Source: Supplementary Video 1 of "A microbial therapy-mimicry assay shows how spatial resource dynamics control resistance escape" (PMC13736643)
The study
The authors grow budding yeast (Saccharomyces cerevisiae, engineered strain yNA16) colonies from single cells on agar, as a model of therapy resistance in crowded populations. Treatment is a temperature shift: sensitive cells divide at 30 °C (off) but are designed to arrest at 35 °C (on). Cells switch at random and irreversibly to a heat-resistant state, which also changes their fluorescent protein from red to green.

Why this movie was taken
It is the example colony introducing the assay, under an intermittent schedule of 11.5 h on and 21 h off. It is a single-panel, multichannel fluorescence time-lapse at low magnification. In display colours, sensitive cells are blue and resistant cells yellow. A grey outline indicates the current treatment state. One frame every 30 min; printed clock (hours:minutes) from 00:00, which is 24 h after seeding, to 165:30. Scale bar 1 mm. The background looks tan in the first frame and dark in the last; the paper does not explain this.

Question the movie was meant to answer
Where and when do resistant cells become visible, and how do both cell types grow and spread as treatment is switched on and off?

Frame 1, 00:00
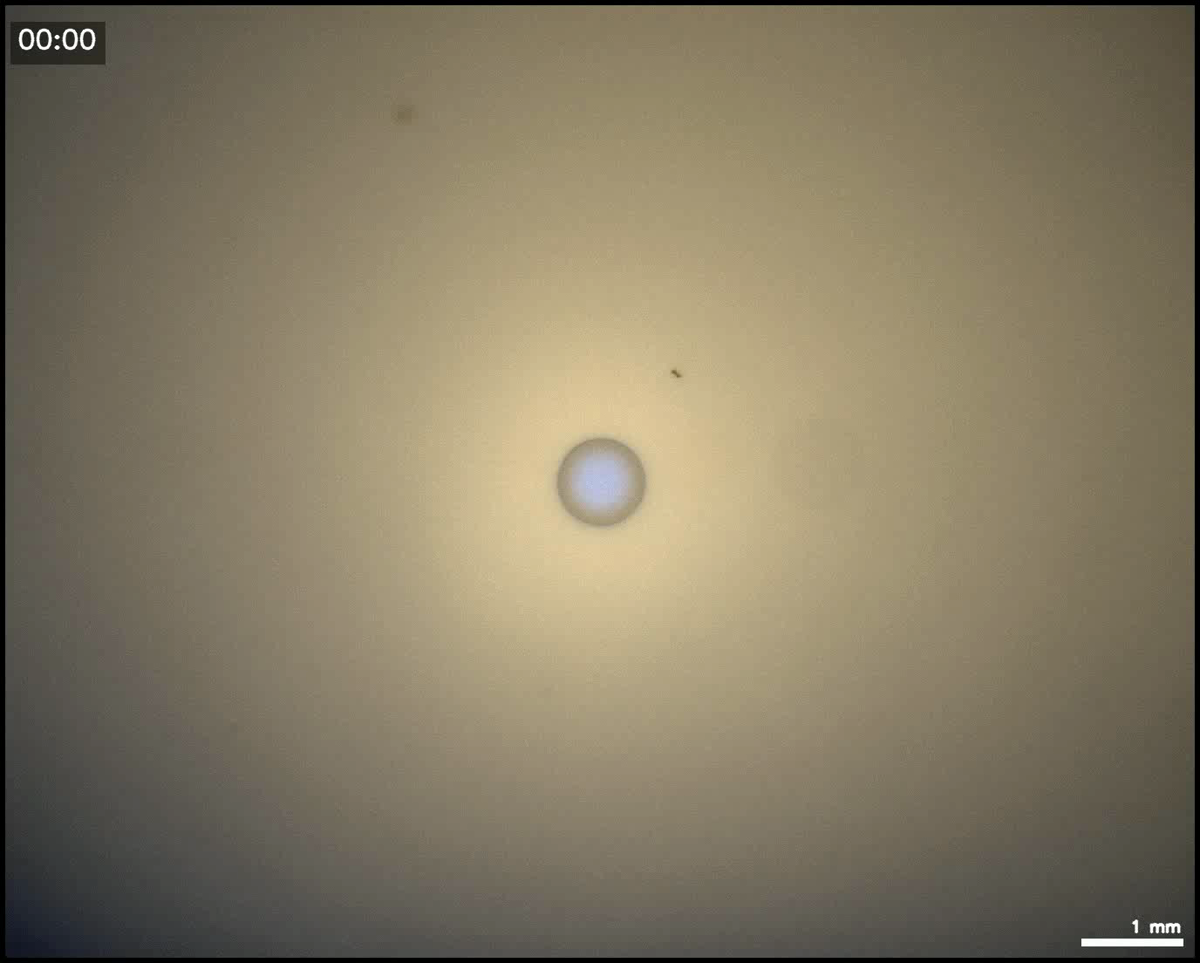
A yeast colony is a crowded population of non-motile cells descended from one founder: each bud pushes its neighbours, so the colony spreads only as fast as its cells divide and shove. In other yeast colonies, nutrients drawn from the agar favour growth in a band near the edge, while interior cells slow down and are hemmed in. Here sensitive cells divide at 30 °C and are designed to arrest at 35 °C. Rare, random and irreversible switching makes heat-resistant cells, whose descendants inherit both the resistance and the changed fluorescent protein. The experiment asks whether such a lineage can expand when treatment stops its neighbours, or stays trapped behind them, depending on where it arose.

At this point, 24 h after seeding, the founder has already produced a smooth, circular colony about 0.9 mm across, probably of 10⁵ cells or more. Its roundness implies even growth on all sides. The sensitive-cell signal is strongest in the centre and fades toward the rim, as expected if the colony is a dome with more cells stacked in the middle. No resistant patch is visible, but single switched cells or tiny clones could already be present, since the bright tan background would hide weak resistant signal. The frame has no obvious treatment outline, so heat is probably off.

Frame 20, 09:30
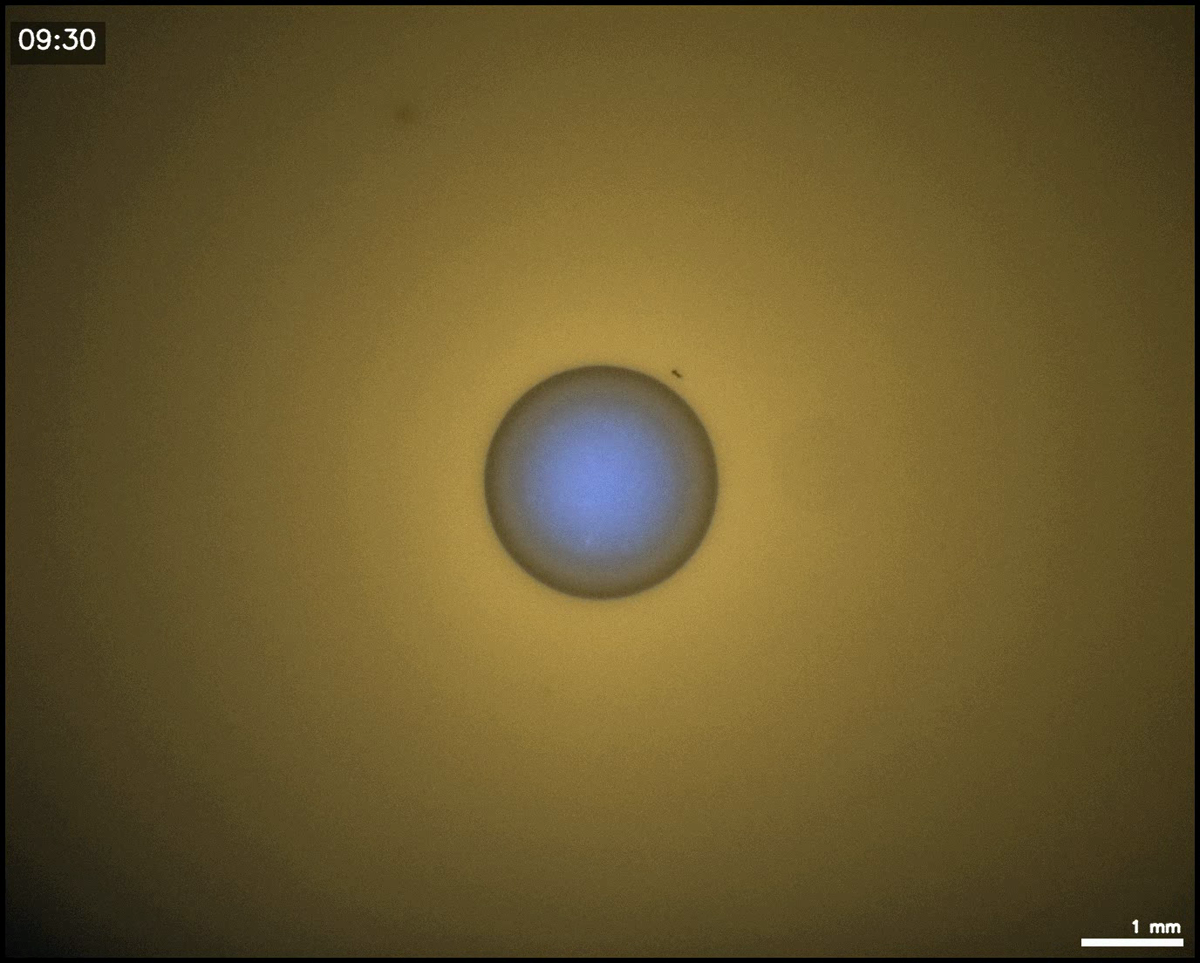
The sensitive cells are dividing freely and driving the colony outward at a nearly constant speed: its diameter rises from about 0.9 to 2.3 mm, so the edge advances roughly 75 µm per hour with no pause. This steadiness, and the still absent treatment outline, suggest that heat stayed off.

If every cell were still doubling and adding to spread, the edge would accelerate as the colony grew. A constant speed instead suggests that a rim band of roughly fixed width drives the advance, with interior growth slowed or going into thickness. The area rises only about sevenfold, although height is not measured here.

Sensitive-cell signal now fills a broader centre, consistent with a wider, probably thicker dome. The dim rim may be thinner, or hold young cells whose fluorescent protein has not yet matured. The colony stays circular and no resistant patch is clear; a faint fleck between centre and edge is too weak to call a clone, and the background could still hide small ones.

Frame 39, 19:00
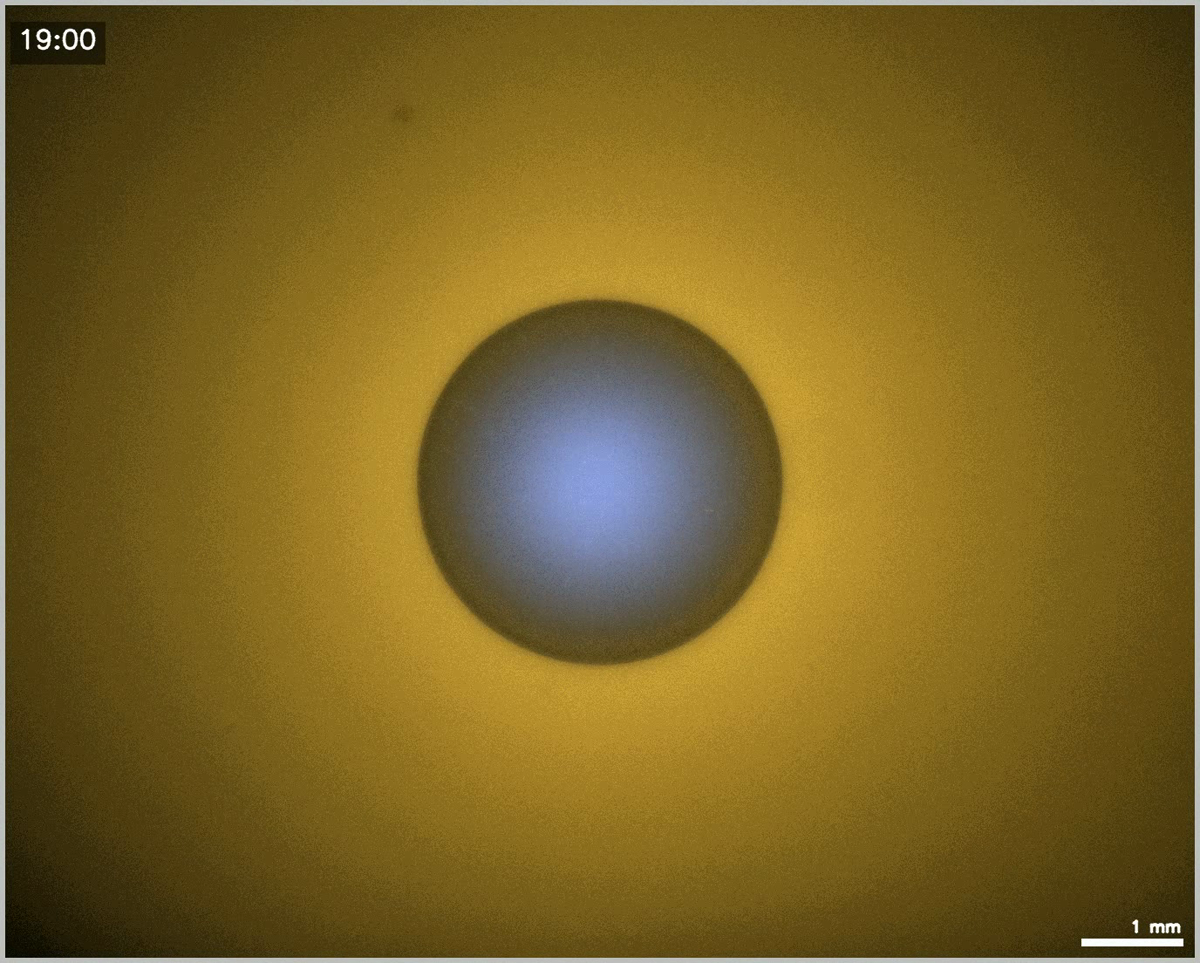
The sensitive cells have kept dividing and pushing outward, and treatment has only just begun: the outline is absent at 17:30 and present from 18:00. The colony widens from about 2.3 to 3.6 mm, so its edge advances roughly 70 µm per hour, close to the earlier speed. This supports a growing rim of fixed width, still well fed by the agar.

The edge has not visibly slowed since heating began. The agar must warm, and cells probably have to reach the blocked step of their cycle before they stop; cells blocked at that step may also keep enlarging for a while, so arrest need not halt the edge at once.

The rim stays smooth and circular. A tiny fleck of resistant-channel signal appears at about 18:00 in the interior, roughly 0.6 mm behind the edge. If it is a resistant clone, it probably arose before heating and was left behind by the advancing rim. It is too small to identify with confidence. From here, resistant cells near the rim would have both food and room.

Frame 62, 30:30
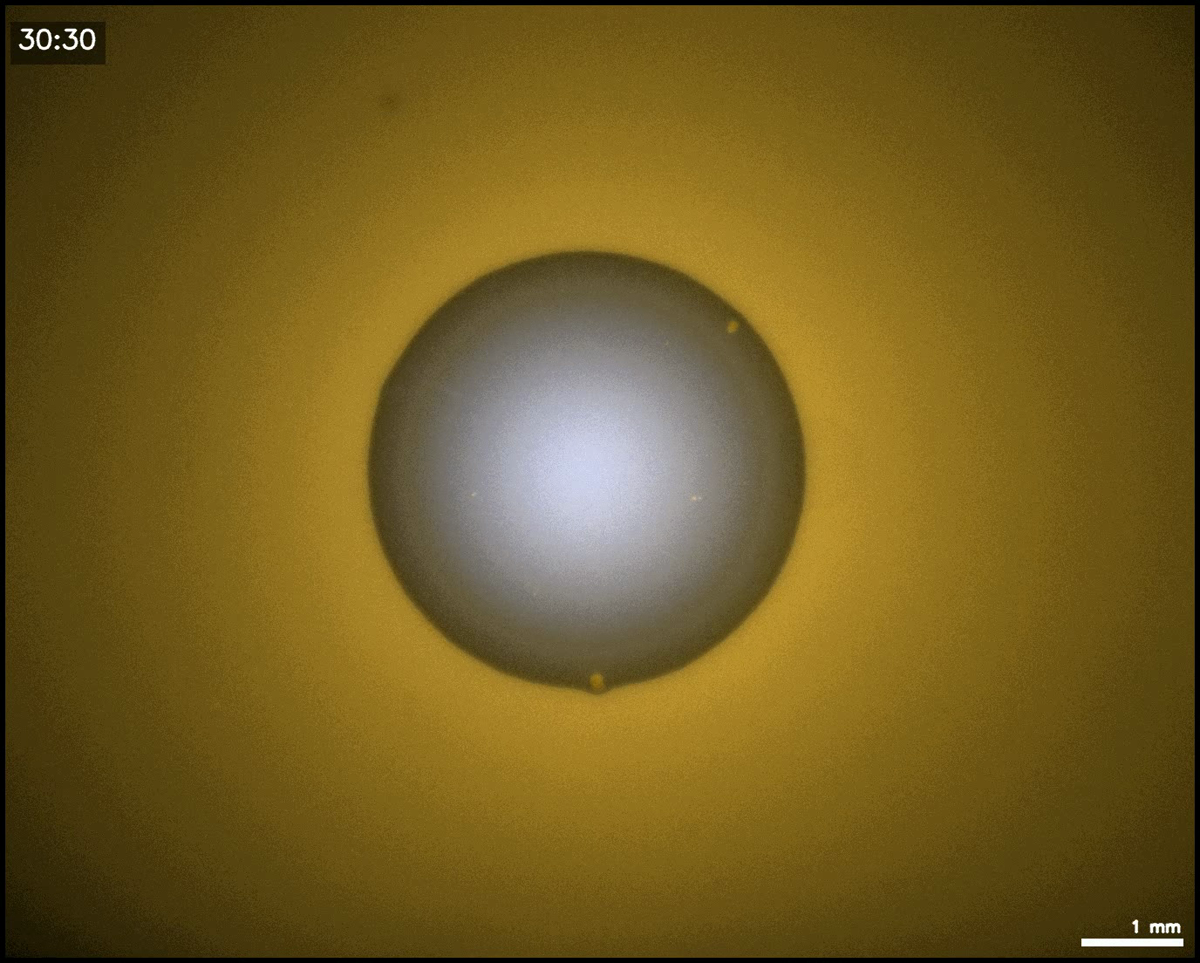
Heat has now nearly stopped the sensitive cells, while two resistant lineages near the rim keep growing. The edge slows from about 70 µm per hour, beginning roughly 3 h into heating, to about half by 23:00-24:00 and almost nothing by 28:30 (diameter 3.6 to 4.3 mm). This gradual stop fits agar warming and cells completing divisions or enlarging before arrest, though the frames cannot separate these.

Resistant-cell patches become clear near the rim by about 25:30-26:30, some 8 h into treatment, only 0.1-0.16 mm behind the edge, and enlarge to 0.1-0.2 mm. One pushes the front outward as a small bump; the other remains just behind the edge. Two interior flecks, about 1 mm behind the edge, are seen earlier: the first was already present when heat began and a second appears from about 20:30. They neither grow nor move while the edge leaves them behind, as expected of small clones limited by food or confinement. Rim clones probably descend from cells that switched before or early in heating and became visible through growth.

Signal in the resistant channel also rises smoothly across the centre while bare agar stays constant. Without discrete clones, autofluorescence or crosstalk is likelier than mass switching; an untreated colony in this study shows a similar, later rise. The outline has gone by 30:00, so sensitive cells can now begin recovering.

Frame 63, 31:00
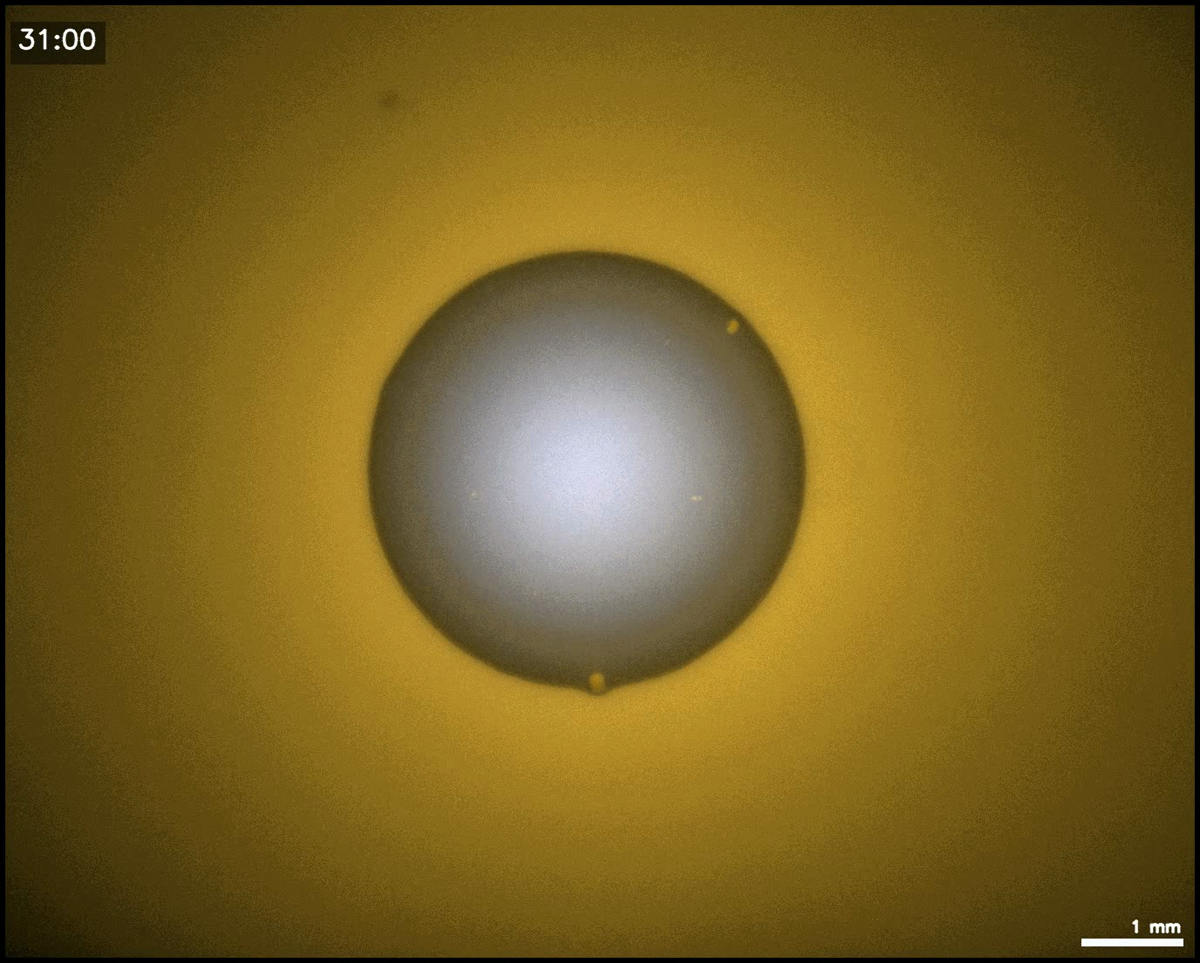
The sensitive cells have not yet resumed spreading, although the heat is now off. The colony stays about 4.3 mm across; at its earlier speed, the edge would have advanced roughly 35 µm in this half hour, a small but probably detectable shift. A lag is expected, since the agar must cool and the arrested cells must regain the blocked function, complete division and produce enough buds to push the rim outward.

The resistant patches keep their positions, one at the bump and one just behind the edge. They look slightly clearer, but any growth is too small to measure here.

Signal rises across the colony, but bare agar brightens by a similar amount, so this step is a change in imaging and not evidence of new fluorescent protein or switching. The slow rise in the centre during heating was different, because the agar stayed constant then; it came from the cells themselves.

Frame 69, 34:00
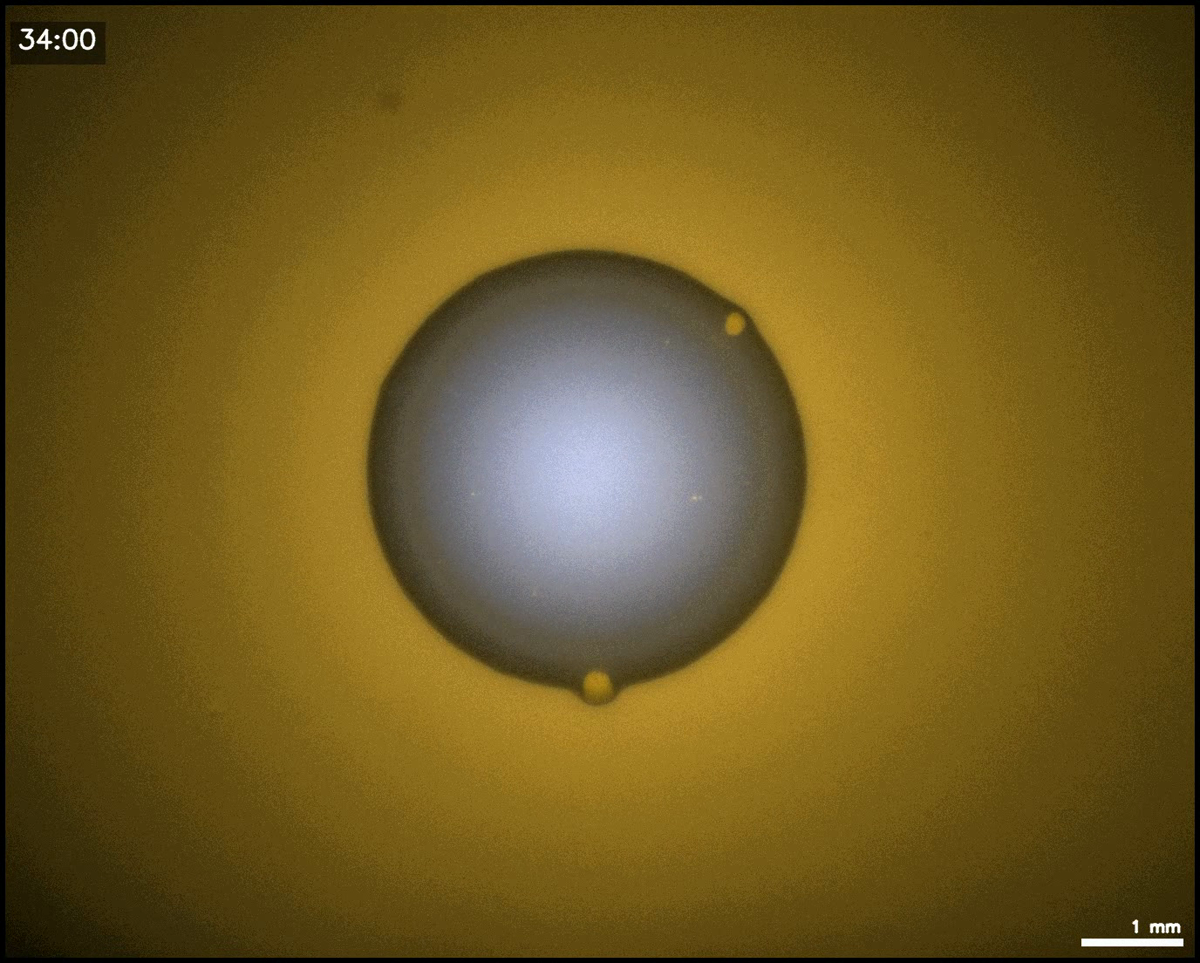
The sensitive cells remain almost stalled about 4 h after heating ended, so the resistant rim lineages keep their advantage after treatment. Away from the clones, the colony stays about 4.3 mm across; its earlier speed would have added roughly 0.4 mm. Agar cooling is unlikely to explain so long a lag. Sensitive cells probably still need to rebuild the blocked function and re-enter division, though some divisions too few to move the rim could be hidden.

The bump clone widens from about 0.15 to 0.3 mm and carries the front outward by roughly 0.1 mm. Its area rises about fourfold, near two doublings in 3 h, so its cells are probably still dividing quickly. The second clone grows more modestly, to about 0.2 mm, and now lifts the edge into a corner, probably by pushing stalled sensitive neighbours ahead of it. The interior flecks do not grow, consistent with limited food or confinement.

The smooth central resistant-channel signal falls, partly with the agar but somewhat more than it. Switching is irreversible, so a signal that falls again is further evidence against mass switching.

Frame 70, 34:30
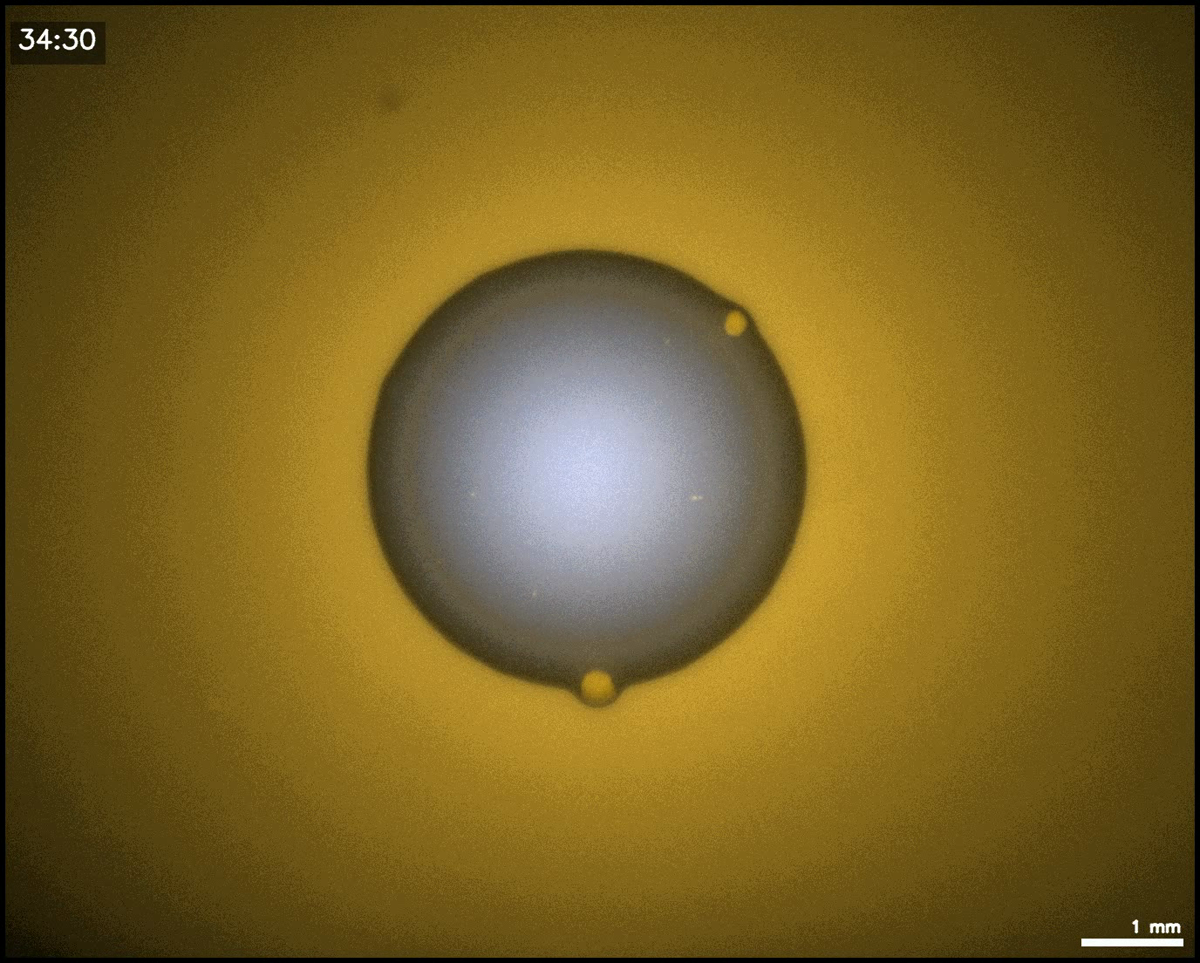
The sensitive cells are still stalled about 4 h after heating ended: their rim does not move away from the clones, where the earlier speed would have added about 35 µm. Both resistant lineages probably keep dividing, but half an hour is less than one doubling by the earlier estimate. The bump clone widens slightly and its front advances perhaps 20 µm, while the second clone enlarges even less; these changes are close to the measurement limit.

A dim margin lies ahead of the bump clone and continues into its flanks. It could be sensitive neighbours pushed or dragged outward, or the clone's own thin edge of young cells with immature fluorescent protein. The clone's signal fades gradually toward its front, which fits the second idea, but the two cannot be separated here.

The interior flecks stay the same size. Agar and colony brighten together, so this is not new switching.

